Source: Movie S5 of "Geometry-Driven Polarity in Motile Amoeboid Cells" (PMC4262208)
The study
The authors place Dictyostelium discoideum cells, starved for about three hours, in microfluidic devices with narrow channels joined by wider regions. They film how the cells move, change shape and arrange their cytoskeleton. No chemoattractant gradient is applied; a gentle flow of buffer supplies fresh medium and oxygen.

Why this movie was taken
It is part of the fluorescence imaging of the cytoskeleton in channel-confined cells. The cell has an AX2 (wild-type) background and co-expresses myosin II-GFP and LimE-RFP, a marker of filamentous actin. The myosin II-GFP signal is shown here in green; Movie S4 shows LimE-RFP in the same cell. Laser-scanning confocal microscopy, in one plane through the centre of the cell body. The channel runs horizontally and its walls are not labelled; channels are 20 µm high, and the width for this movie is not stated (probably 10 µm). Single panel, 274 frames, about 2 s apart; the printed clock runs from 0.0 to 9.1 min. No scale bar.

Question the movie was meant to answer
How is myosin II distributed in a cell inside a narrow channel, and how does that distribution relate to the cell's shape and movement over time?

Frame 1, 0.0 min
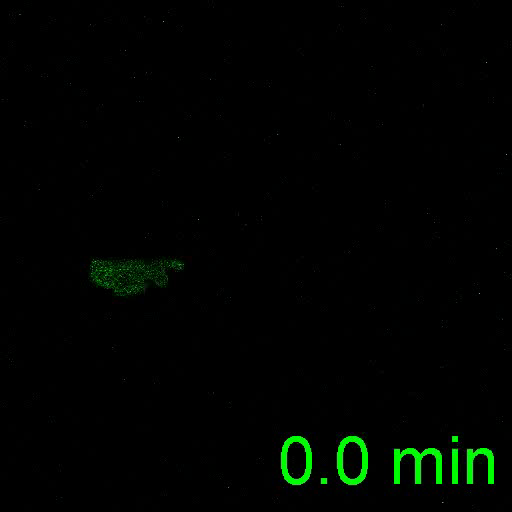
This *Dictyostelium* cell moves by dividing labour between two actin systems. At the front, Arp2/3-driven polymerisation of branched actin pushes out pseudopods. At the sides and rear, myosin II assembles into bipolar filaments that pull on cortical actin, retract the tail and suppress stray protrusions. From work on open surfaces, myosin II cycles between a soluble cytosolic pool and cortical filaments, with heavy-chain phosphorylation favouring disassembly, so a bright cortex in the GFP channel reports assembled motor and a diffuse haze mostly the soluble pool. After about three hours of starvation cells are becoming motile and chemotactically competent, but with no gradient here, polarity must come from the cell itself and from the walls. The movie asks where myosin II gathers under that confinement, and whether it tracks the direction of travel.

At the start the cell seems to be already polarised but with little myosin II concentrated at its cortex: the GFP is grainy and spread through the body, perhaps slightly stronger toward the blunt end. The opposite end carries two projections, the longer one running along the straight side of the cell, which is probably pressed against a channel wall. These are probably pseudopods, making the blunt end the likely rear, though one frame cannot show direction.

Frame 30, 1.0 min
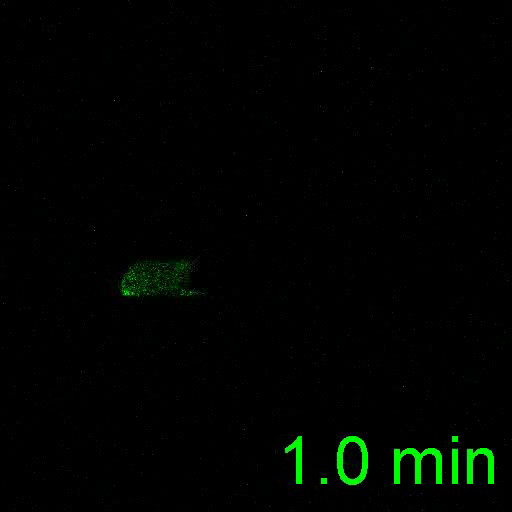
The cell moves toward its pronged end, confirming the blunt end as the rear, and it does so in steps: the front advances while the rear stays anchored, then the rear lets go. The body first fills the gap between two straight sides, presumably both channel walls. The front extends a long, thin protrusion along one wall while the rear barely moves and becomes concave between two trailing corners, as if still adhering to both walls.

At about 0.6 min myosin II brightens along the first wall, at the rear and in the thinning protrusion. By 0.8 min that protrusion has withdrawn, a new one leads along the opposite wall, and the rear has pulled forward and rounded up. Myosin II now marks the rear edge, strongest at one wall-side corner. This timing fits myosin II filaments assembling on stretched cortex and contracting to break adhesion and withdraw the losing protrusion, though cortex gathering as the rear shortens could also concentrate the signal.

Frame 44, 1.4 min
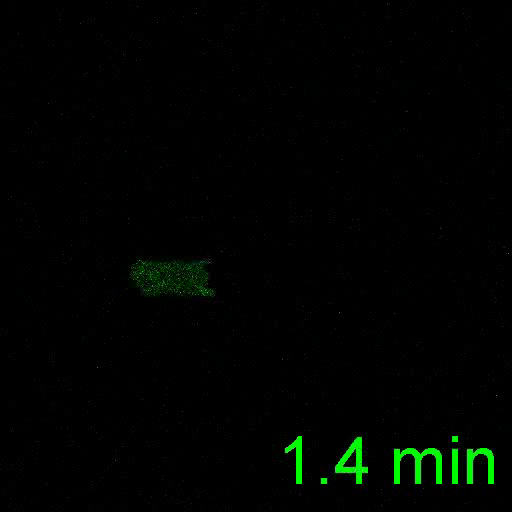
The cell takes another step along the channel by alternating between pseudopods on its two walls, and its rear myosin II patch disappears once the trailing edge has shifted. Within a few seconds the thin protrusion on the same wall as the bright rear corner withdraws, while a broad, blunt front advances along the other wall. The lagging side then catches up, and by 1.4 min the front has two wall-hugging prongs again, with the edge between them concave. Wall contact probably favours protrusion at these corners, though only the LimE-RFP signal could show where actin drives it.

The bright rear corner fades in under about 10 s as the rear inches forward, leaving diffuse, grainy GFP. Because the loss is local, filament disassembly after contraction explains it better than bleaching, though the patch could have left the focal plane. The rear then mostly stalls, with only the once-bright corner drawn in, so the cell lengthens. The front prongs carry GFP at no more than the body's level, which soluble motor alone could supply, so they do not yet show assembled myosin II at the front.

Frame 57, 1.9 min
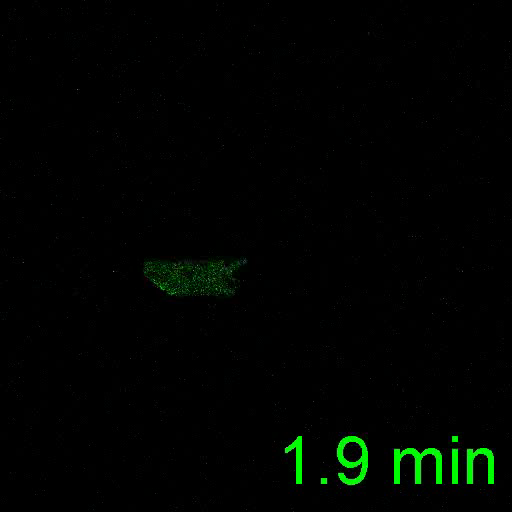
The cell switches from two wall-hugging prongs to a single broad front, then back to a wall-side prong, while its rear peels off one wall only. The cortex between the prongs catches up by 1.5 min and bulges ahead by about 1.7 min, so protrusion is not restricted to wall contacts, which weakens my earlier suggestion that they favour it. The front then flattens and a thin prong grows along the wall where the rear still holds.

The rear tip on that wall only creeps forward, while the previously bright corner on the other wall keeps withdrawing, leaving a long oblique edge. Because the front outpaces the rear tip, the cell lengthens. A faint, thin line of myosin II appears along this free edge by about 1.8 min and persists at 1.9 min. It forms after the corner has begun to peel, so tension in the unsupported cortex probably recruits or retains filaments there, which then help shorten the edge. The rest of the GFP stays diffuse and grainy, consistent with a mostly soluble pool.

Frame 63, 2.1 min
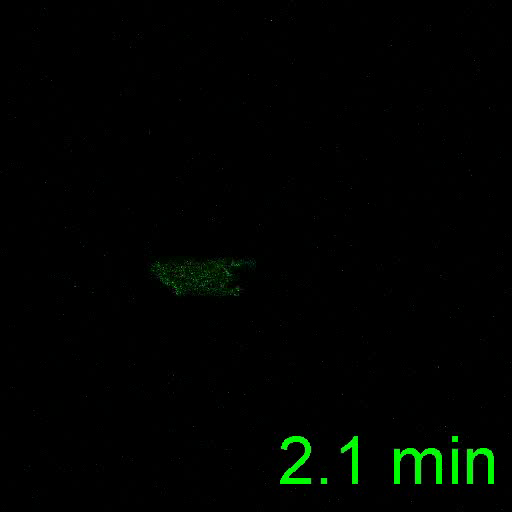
The cell now advances both ends at about the same pace, so its length holds steady instead of growing, and the rear tip that had only crept along its wall comes forward. The leading prong extends along that same wall while a shorter prong emerges on the opposite wall, restoring the two-pronged front. The cortex between them stays almost in place and becomes a deeper cleft. Because the rear closes in on this stalled cleft, the main body shortens as the prongs lengthen, so cytoplasm is probably being pushed into them by rear contraction as well as actin polymerisation driving their tips.

Myosin II no longer forms a clear continuous line along the oblique rear edge, only scattered bright grains, although that edge keeps moving forward. Retraction therefore does not need a strong visible band. Faint GFP along the cleft from about 2.0 min may mean filaments restrain protrusion there, but it barely exceeds the noise.

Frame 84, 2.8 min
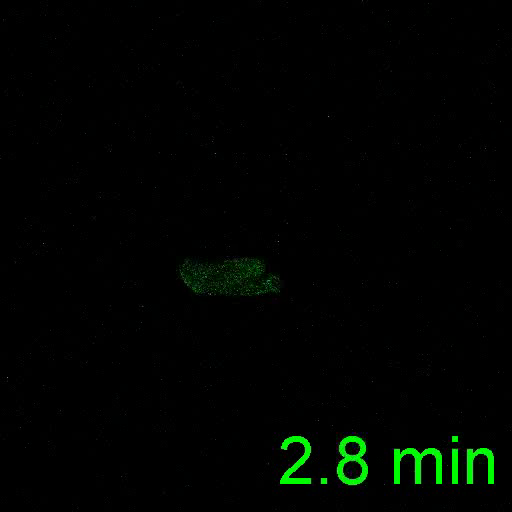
The cell switches its leading side again, dropping the long prong on one wall in favour of the short one opposite. The long prong collapses within about 6 s between 2.2 and 2.3 min, and the cleft largely fills, probably as its cytoplasm returns to the body. The cell shortens, then lengthens again as the other prong takes the lead and a broad lobe regrows on the first wall. The rear keeps advancing during the collapse, so pressure from behind cannot alone sustain a prong; local actin support or wall adhesion probably decides which survives.

The lagging rear tip slides forward fastest until about 2.5 min, making the oblique rear edge more upright, then slows while the fronts extend. Myosin II is brightest not in the collapsing prong, which stays at body level, but in the short prong that replaces it: a patch up to about 1.8 times the body appears there at 2.1–2.2 min and returns at 2.4–2.5 min as that prong takes over. Local enrichment therefore does not mark a prong for withdrawal; it may stiffen the winner's cortex or arrive with inflowing cytoplasm. No sustained rear band forms, so diffuse cortical tension, or filaments too sparse to resolve, may suffice for retraction.

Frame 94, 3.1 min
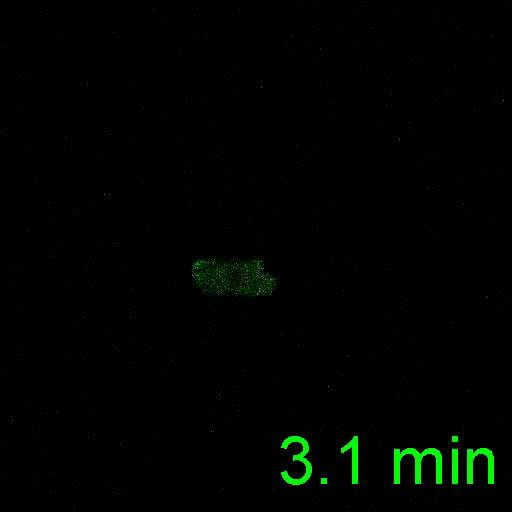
The cell stops gaining ground at its front while its rear keeps coming forward, so the body shortens by roughly a sixth and the trailing edge becomes more upright. The leading prong extends until about 2.9 min, then withdraws and grows stubbier, while the broad lobe on the other wall stalls and its front flattens.

Myosin II gathers at that stalled lobe: a bright spot at its wall-side corner at about 2.9 min becomes a short line along the flattened face, persists as spots at 3.0 min, then mostly fades by 3.1 min. This strengthens the view that assembled myosin II does not belong only to the rear. Because the lobe stalls before the signal appears, filaments probably assemble where protrusion has ceased and stiffen that cortex rather than stopping it. The lobe does not clearly retract, and the prong shortens without a comparable band, so local myosin II enrichment and withdrawal are not tightly coupled. Bright grains at the wall-side rear corner are only suggestive.

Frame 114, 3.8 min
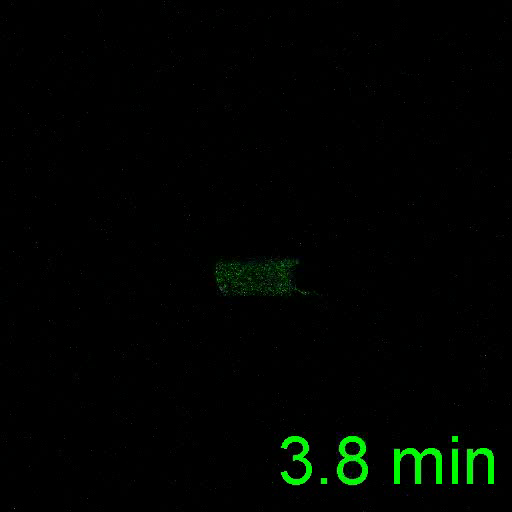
The cell regrows its wall-side prong, then drains it and shifts the advance to the stalled lobe opposite. From about 3.2 to 3.5 min the prong lengthens while the lobe barely moves at first. The body's front then jumps forward, flattens and sends a small prong along the opposite wall by 3.8 min. The old prong thins to a strand, yet its tip creeps forward or holds rather than retracting, so it is probably still adhering while its cytoplasm returns to the body.

The strand's base keeps about the body's myosin II level until 3.7 min, then falls to about three quarters of it by 3.8 min. In the study's LimE-RFP movie of this cell, F-actin there has already dropped to under half the body's level. Myosin II thus outlasts F-actin in the draining prong, which fits some filaments squeezing it or bearing tension, but it does not brighten.

The rear advances steadily and becomes nearly upright, and a thin myosin II rim now lines it, clearest at about 3.2–3.6 min and 1.2–1.3 times the body. The F-actin signal is lower at this edge, so extra cell thickness is an unlikely cause. Assembled myosin II is probably pulling the rear in here.

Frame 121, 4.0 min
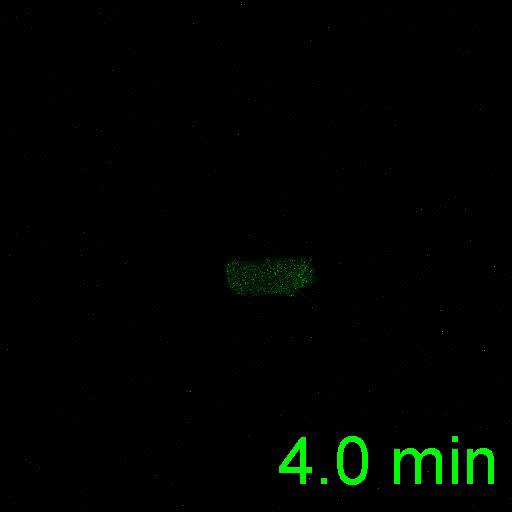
The cell completes its switch to the opposite wall: it abandons the old strand and turns the new prong into a broad front. The strand dims in place over about 6 s and is gone by 3.9 min, without its tip visibly sliding back, so it probably drains and thins below detection or leaves the confocal plane. Its myosin II dims with it, so a role in withdrawal remains unproven.

The new prong lengthens until 3.9 min, then the cortex beside it jumps forward within about 4 s and fills the cleft. The rear moves fastest around then too, so rear contraction and cytoplasmic flow may help fill the front alongside actin polymerisation. By 4.0 min, the front slants toward the new leading wall and the rear corner on the strand's wall has rounded off, shortening contact there from both ends.

Myosin II is raised at both ends: the rear rim stays about 1.2 times the body as the rear speeds up, which fits contraction, and a patch about 1.6 times the body fills the growing prong and then the slanted front. Advancing cortex can therefore also carry extra myosin II.

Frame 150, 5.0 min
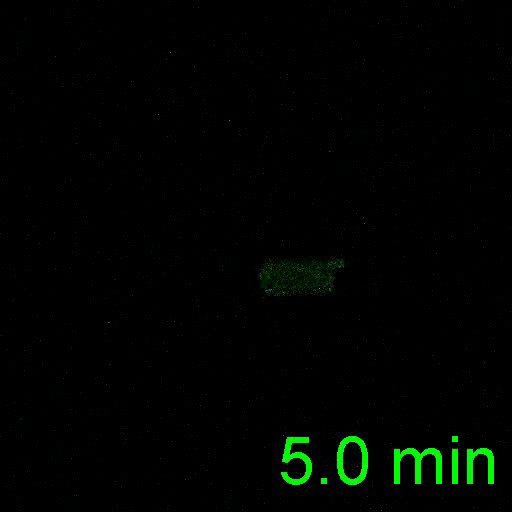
The cell runs through its front-switching cycle again, first returning to the wall it had just abandoned. By 4.2 min the slanted front splits into a blunt pseudopod toward that wall and a thin spur on the other. The winner lengthens until about 4.6 min while the cortex beside it falls back slightly, forming a deep cleft.

The pseudopod then thins to a strand whose distal part curves off the wall before its tip slides back by 4.8 min, and it is gone by 5.0 min. Lost adhesion probably lets this one retract visibly, unlike the previous strand. The body front starts jumping forward while the strand is still extended, so it cannot depend only on cytoplasm released by the strand's collapse. The rear keeps advancing throughout, and a prong leads on the opposite wall by 5.0 min.

Myosin II is enriched, up to about 1.8 times the body, at the pseudopod's base from about 4.5 to 4.7 min, when it is longest, then falls as the strand thins and slides back. It therefore precedes retraction here rather than building up during it. The rear rim is weaker and patchy, brightening for a few frames at a time, including the mid rear edge at about 5.0 min.

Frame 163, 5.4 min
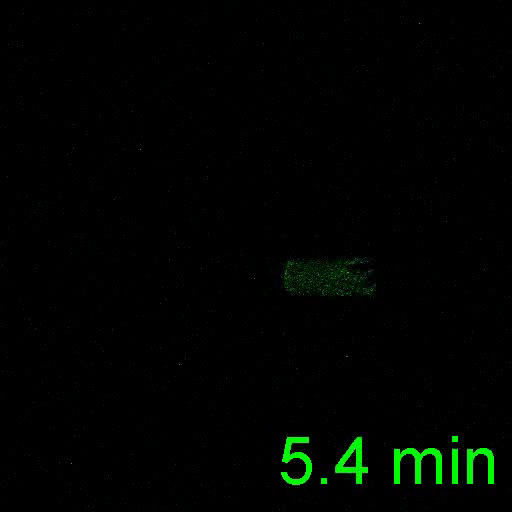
The cell keeps moving along the channel and begins another handover at its front, but it now keeps several protrusions alive at once. The prong that led at 5.0 min lengthens, while a new pseudopod emerges by 5.1 min on the wall where the last strand withdrew. The cortex between them jumps forward by 5.2 min, largely filling the cleft. The new pseudopod then broadens and draws level, while the old prong thins without clear retraction of its tip, suggesting that it still adheres as cytoplasm is diverted to its competitor. Myosin II is about 1.5–1.8 times the body in the leading prong until about 5.3 min, and briefly in its new rival too, so it again does not single out the loser.

By 5.4 min the thinning side carries two narrow, GFP-bearing streaks. These may be separate projections, or the myosin-lined edges of one draining prong; one frame cannot distinguish them.

The rear follows nearly as far as the old prong's tip and changes from rounded to almost upright. A myosin II rim lines it as it advances, about 1.2 times the body over the interval and clearest at 5.2–5.3 min, so contraction at the trailing edge probably contributes to this retraction.

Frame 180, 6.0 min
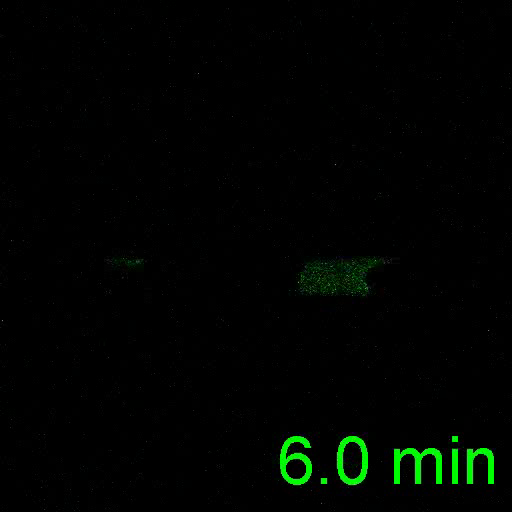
The cell hands its lead back to the opposite wall. The old prong there disappears by 5.6 min, while the newer pseudopod keeps a spur reaching into the channel. The two GFP streaks therefore were probably separate projections, one belonging to this pseudopod. It then shrinks as the neighbouring cortex moves forward. By 5.9 min a fresh prong grows on the old wall, becoming long and thin by 6.0 min as the losing side draws back to a short, concave front.

Myosin II stays raised on the losing side for about 25 s: it peaks at over twice the body at the pseudopod's base at 5.6 min, then marks its stub from 5.7 to 5.9 min as that side draws back. This is a clear case where filaments probably help retract a failing protrusion.

The rear slows to about half its usual speed, then turns oblique as it lags on the losing wall. Its myosin II rim is lost, while the study's LimE-RFP movie shows F-actin rising to body level there. Weaker contraction may explain the slowdown, though timing alone cannot prove it.

A second GFP-bearing structure appears well behind, on the new prong's wall, and lengthens. It is probably another cell's edge entering the confocal plane, since a shed fragment should not grow.

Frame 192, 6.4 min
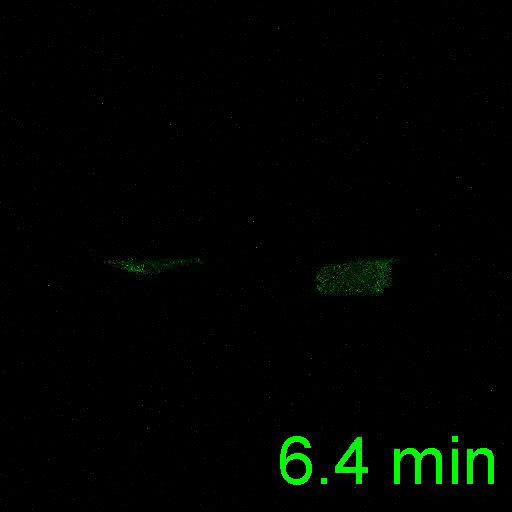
The cell gives up its newest wall-side prong and carries the front forward as a broad face, repeating its switching cycle. The prong lengthens and thins to a strand by 6.2 min. Its base holds about the body's myosin II level until then, while the LimE-RFP movie shows F-actin there falling to about a quarter of the body's. This suggests some myosin II on its cortex, as at 3.7 min, rather than a build-up. The signal then weakens while the strand's tip holds, and only a stub remains at 6.4 min. Because the body advances over the base before the tip gives way, the strand is partly overtaken as well as withdrawn.

The rear barely moves until 6.2 min, then comes forward and rounds off along with the advancing front. A small myosin II patch lights the lagging rear corner for a few seconds as this release begins, and another lies behind the new broad front by 6.3–6.4 min. Contraction and front extension are therefore probably coupled through cytoplasmic flow, without a full rear rim.

The structure behind greatly lengthens along the wall toward the first cell, then thickens into the channel with GFP grains at its bulge. This supports its being a second, following cell.

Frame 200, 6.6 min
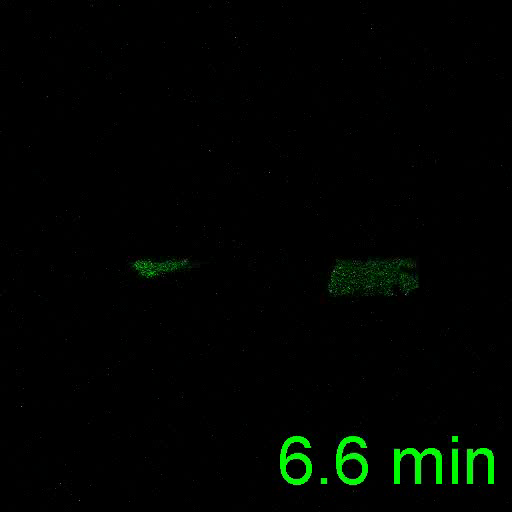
The cell starts its next advance from the middle of its front instead of from a wall. The leftover stub is overtaken by 6.5 min, as a blunt pseudopod emerges from the free face between the walls. This pseudopod then widens toward the wall opposite the stub, while a shorter prong grows on the stub's wall. Protrusion can therefore begin without side-wall contact, although floor or ceiling contact lies outside this plane. Dark gaps beside the pseudopod's base are probably fluid-filled clefts, though vacuoles are possible.

The front outpaces the rear, so the cell lengthens by roughly a sixth, while its rounded trailing edge straightens. Myosin II stays grainy, without a sustained band at the rear or in the new pseudopod.

The second cell draws in its thin trailing end as its leading strand thins and largely disappears, leaving a shorter, brighter body. Myosin II filaments may be contracting it, but the brightening could simply reflect more cytoplasm in the confocal plane.

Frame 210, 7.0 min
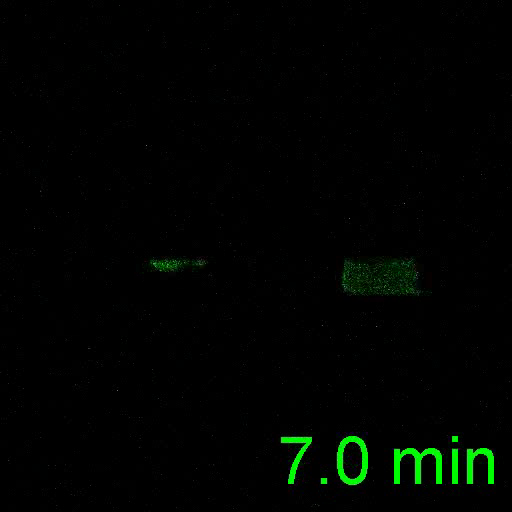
The cell changes to a thin wall-side prong and then brings its rear up behind a nearly stationary front, so the main body shortens by roughly a tenth. The blunt pseudopod narrows by 6.7 min to a spur on the wall where it had widened. The spur's tip then roughly holds its position, while the notch beside it fills to leave an almost upright front face. The rear advances fairly steadily, its lagging corner catching up as the edge rounds and then becomes upright. Cytoplasm displaced by the rear probably helps fill the notch, although local actin growth could do so too.

From about 6.8 min myosin II lines the middle of the rear edge in every frame and strengthens to nearly twice the body's level by 7.0 min, while F-actin stays low there in the LimE-RFP movie. This is the clearest rear band since the first minute, and it builds as the rear closes on the front, so contraction at the trailing cortex is a likely driver.

The second cell moves forward along its wall, withdrawing its tail and its bulge into the channel while a slender leading extension regrows. Its movement at both ends strengthens its identification as a following cell. Its signal falls by 6.8 min as the bulge flattens, so the earlier brightness probably partly reflected how much cell lay in the confocal plane.

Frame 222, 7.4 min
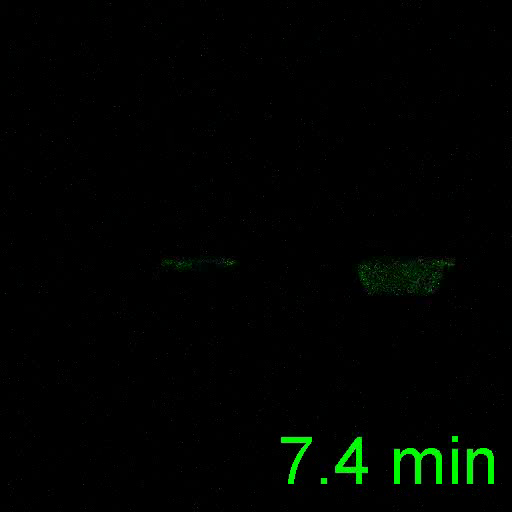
The cell hands its lead to the opposite wall, the one the second cell follows. Within a few seconds of 7.0 min, a broad pseudopod emerges there while the old spur fades and the front beside it falls slightly back, opening a notch. The pseudopod lengthens until about 7.3 min and then nearly stalls, as the lagging cortex fills most of the notch and leaves only a thin prong. This again suggests that actin-driven extension comes first and the body catches up, probably aided by cytoplasmic flow.

The rear advances steadily but faster on the losing wall, so it turns oblique and wall contact there shortens from both ends. The myosin II band at the rear edge persists until about 7.4 min, at roughly 1.5 to 2 times the body's level, and keeps to the edge as it tilts. Its half minute of life and low F-actin signal fit filaments assembled on a contracting rear cortex. The growing pseudopod also carries about 1.7 times the body's GFP at 7.1–7.3 min, so the rear is not the only enriched site.

The second cell extends its leading strand faster than its tail advances, and its main body flattens and dims. It is probably moving cytoplasm forward, although drift out of the confocal plane would also dim it.

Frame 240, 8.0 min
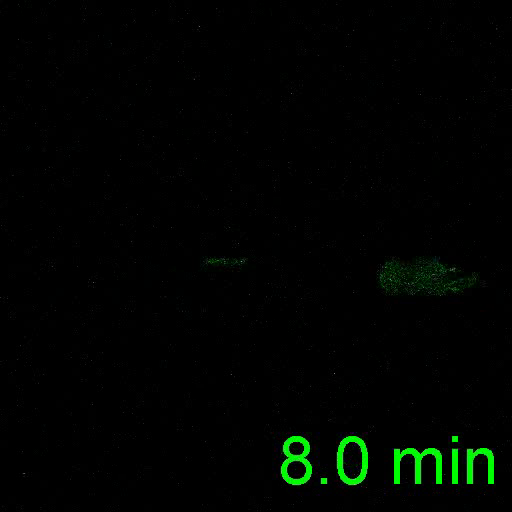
The cell hands its lead back to the other wall while keeping a continuous slow advance at the rear. The old prong extends a little at first, then slows. By 7.6 min a new pseudopod emerges on the opposite wall, draws level by 7.7 min and leads from 7.8 min as the old prong shrinks to short, GFP-bearing projections. By 8.0 min the winner is long and slender, its tip angled off the wall. The front of the main body barely advances while the rear keeps coming, so the body shortens by roughly a fifth as its rear becomes upright, then rounded. Rear-driven flow probably helps supply the prong, with local actin choosing the wall.

Myosin II grains brighten briefly in the losing prong at 7.8 min, fitting a role in withdrawal, but no rear band forms.

The second cell's visible length falls by nearly half, mostly because its trailing end jumps forward around 7.6–7.7 min. Its front does not thicken, so my suggestion of forward cytoplasmic transfer weakens; it may be sliding out of the confocal plane as well as retracting.

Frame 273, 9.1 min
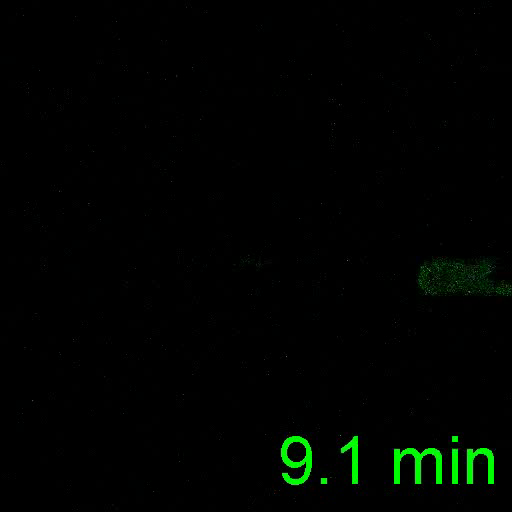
The cell drains another prong, travels briefly as a blunt plug filling the channel, then begins a new prong. By 8.1 min the old prong has thinned to a strand while its tip holds, and myosin II brightens at its base to over twice the body's level for about 10 s, although F-actin there is under half the body's in the LimE-RFP movie. This is the strongest such case: a draining prong that gains GFP suggests cortical filaments tensing or squeezing it, whereas the strands at 3.7 and 6.2 min only kept their level. By 8.3 min the strand has withdrawn and the body has advanced to a flat front.

Until about 8.7 min both ends move at similar speed, apart from a brief lead along the second cell's wall, so sustained travel needs no long prong. The front then notches between its two wall-side corners by 8.9 min, and the corner on the old prong's wall extends beyond the field by 9.1 min. Even with a flat front, the rear edge carries more myosin II than the leading edge, about 1.2 times the body against 0.8, with brighter patches at 8.5–8.6 min. The rim is thin and often lost in single-frame grain, but polarity is present.

The second cell's tail advances as its signal shrinks and nearly disappears, probably partly by leaving the confocal plane.

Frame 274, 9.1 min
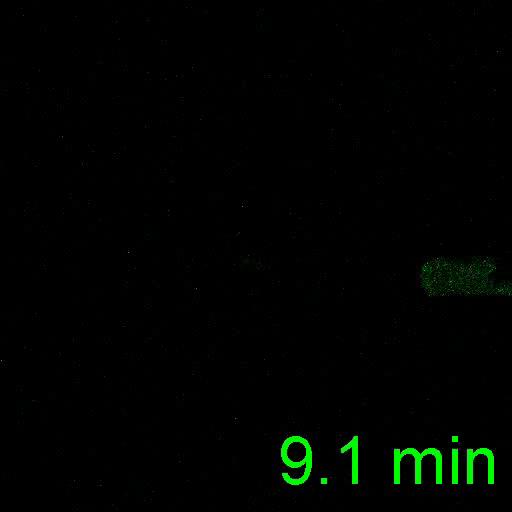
The cell is still in the same step when the movie ends, about 2 s later: its rear edges forward by only a few percent of body length and looks slightly more upright. The lagging front corner and the notch beside the leading prong stay almost in place. A shift this small is close to frame-to-frame flicker, but it continues the earlier steady rear advance. If real, it probably displaces some cytoplasm toward the prong, whose tip lies outside the field, so its growth cannot be checked.

Myosin II looks grainy in this single frame, and no new band forms as the rear moves. Averaged over the last 20–25 s, however, the rear edge still carries more than the body and the leading edge, so the record closes with a weak rear bias. The bias does not show that myosin II is needed: the study's companion movie shows a myosin II-null cell that also walks persistently in a channel.

The second cell persists only as a very faint patch, so its behaviour can no longer be read.

